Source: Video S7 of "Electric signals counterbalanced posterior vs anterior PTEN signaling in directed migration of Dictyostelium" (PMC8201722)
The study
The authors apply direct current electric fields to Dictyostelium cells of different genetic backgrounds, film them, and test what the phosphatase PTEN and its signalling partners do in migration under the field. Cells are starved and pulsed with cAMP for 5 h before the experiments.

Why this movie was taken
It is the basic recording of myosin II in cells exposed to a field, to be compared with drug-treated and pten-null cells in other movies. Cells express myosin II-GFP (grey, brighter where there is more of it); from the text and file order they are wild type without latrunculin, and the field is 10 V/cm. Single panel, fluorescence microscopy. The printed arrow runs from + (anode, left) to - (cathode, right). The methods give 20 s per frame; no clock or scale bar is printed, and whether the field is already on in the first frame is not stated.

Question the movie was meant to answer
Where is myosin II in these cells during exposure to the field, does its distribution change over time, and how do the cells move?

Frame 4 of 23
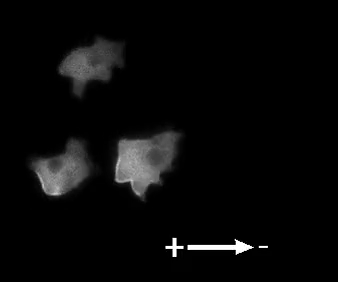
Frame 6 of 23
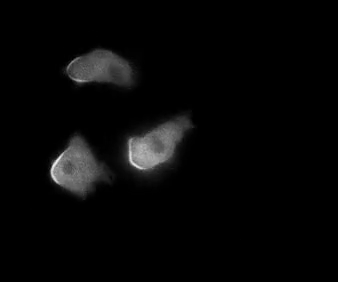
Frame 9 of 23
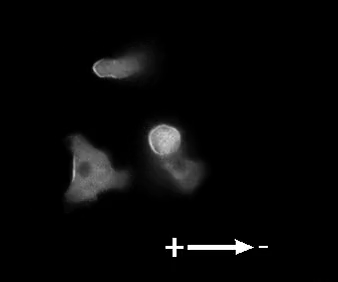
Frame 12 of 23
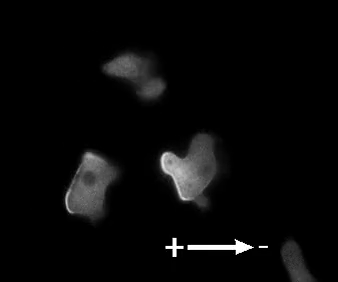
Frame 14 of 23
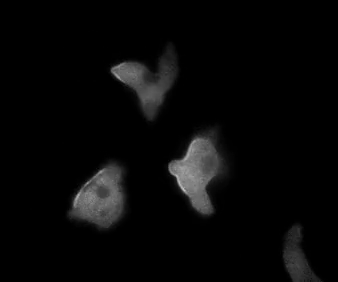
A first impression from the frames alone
A rounded, myosin-rimmed body empties into a side lobe and survives as a shrinking knob. Seen: the cell draws in its oblique front and becomes a ball with cortical myosin around most of its edge by frames 8-9. Over the next 40-60 s a dim lobe on another side expands while the ball shrinks to a knob, with continuous cytoplasm between them. Inference: near-global cortical contraction with one weak outlet could pump cytoplasm, and probably the nucleus, into the new front. The cell would then reorient by moving its contents rather than by turning. A lift-and-reattach event could look similar.

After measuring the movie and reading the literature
Amoeba rounds up, then empties into new front
In one event in one crawling amoeba, the cell pulled in its old front, rounded up, and within about 80 seconds most of its bright contents and its nucleus were in a new front on another side while the ball shrank to a small tail; this looks like a vivid form of ordinary amoeboid turning, and what drove it was not tested.

What cannot be tested comes first: these files hold one marker, one focal plane and 20 s steps, so cause, pressure, cytoplasmic flow and lift-off are inference. The full event was seen once, in 1 of 3 cells.

That event is real. In frames 6-7 the middle cell points up and right, with myosin II along its left rear. By frame 8 that front is gone and a compact body remains, with a faint blurred lobe on its lower right. By frame 9 the body is a ball, and by frame 12 a knob on a broad new cell. The ball's radius falls from 18 to 9 pixels in 80 s and its share of fluorescence from 0.66 to 0.16, while the lobe grows fourfold. The dark nucleus is at the lobe base in frame 9 and in the lobe in frame 10. A single nucleus and a continuous neck argue against a second cell. Total signal is not constant, rising 28% over frames 8-12, so it does not measure volume well.

The claim of myosin around most of the ball in frames 8-9 did not hold. By extent, its rim is no greater than in some latrunculin-treated round cells; only the anode-facing left is clear in frame 9. A wide rim appears in frames 10-12, when the body is already a knob. This counts against a global contraction as the pump. The lobe starts out of focus, suggesting a pseudopod raised and then set down, though frame 7 also shows a focus change.

In frames 17-22 the same cell again passes its nucleus and much of its signal into a new lobe, with no ball and no turn; in frame 23 the trend partly reverses. So, in this cell, transfer does not require rounding. The top cell may do likewise by eye; the left cell does not.

None of the five other movies opened shows the event, but only one has moving wild-type myosin cells. pten-null myosin was seen only as stills in Fig. 3.

The paper's Fig. 3a-d uses this recording but skips frames 8-12; Figs 4 and 6 and the text do not describe the event. The nearest opened paper describes lateral repolarisation and myosin-led rear retraction in Dictyostelium; others describe tail-attached cells with raised pseudopods and protrusions filling with cytoplasm. What is left as new is one vivid example, best read as a known cycle in exaggerated form.

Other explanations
1. Near-global myosin contraction pumping cytoplasm through one outlet as main driver (about 10%). For: rounding comes with, or up to 20 s before, the lobe; near-balanced exchange in frames 9-10. Against: rim extent in frames 8-9 no greater than in latA controls; fullest rim after most transfer; lobe angular and spreading in frames 10-11. Pressure, flow and actin unmeasured.
2. A shared stimulus, such as cAMP, causing brief rounding (about 8%; a lead from general knowledge, no paper opened). For: top and middle footprints fall together at frames 6-7 (1951 to 1305, 2664 to 2071 px). Against: left cell falls only 8% (2350 to 2157), 1 of 3 cells becomes a ball, frame 7 differs in focus.
3. A second cell (about 3%). Against: one nucleus, continuous neck, reciprocal signal, one cell later.
4. Focus alone (about 4%). It affects frames 7-8 and the signal totals, but in-focus frames 9-12 still show body and nucleus shifting.

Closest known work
Nearest, opened (passages): PMC5863766. Dictyostelium cells given a moved gradient stop, protrude and retract transiently, then repolarise with a new front and rear, sometimes lateral; with repellent, myosin II gathers at the rear before retraction and motor contractility is needed. Same: loss of front, lateral repolarisation, rear myosin. Differs: chemical cues; blebs rare and not studied. Left as new: one example in an electric field where the old body becomes a ball and shrinks to a knob as the nucleus moves to a side lobe.
PMC3212573 (opened, passages): 5-10% of wild-type cells are held only by the tail and still extend pseudopods off the focal plane; cytoplasm may flow forward by hydrostatic pressure. Differs: no myosin, no field.
PMC7725310 (opened, passages): protrusions extend and fill with cytoplasm, shifting the cell's centre of mass. Differs: no rounding.
Abstracts only, not opened: PMC4598863, PMC5051935, PMC7007555 (confinement, rear contraction, blebs), PMC8942472 (cortical waves in fields).

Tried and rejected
Rim-to-centre ratio gave almost no rim even in frame 9 (0 of 36 angles above 1.15); judged unfit because out-of-focus light brightens the centre, and replaced by local prominence with controls. That also failed to show a wide rim in frames 8-9. Fixed-threshold areas were not used as volumes. The automatic nucleus fit in frame 8 (175,150) lies on the ball-lobe border and was discarded. A shared contraction of all three cells was checked and not supported for the left cell. Eight searches found no report of this exact sequence; weak evidence, since they cover titles and abstracts of open papers.

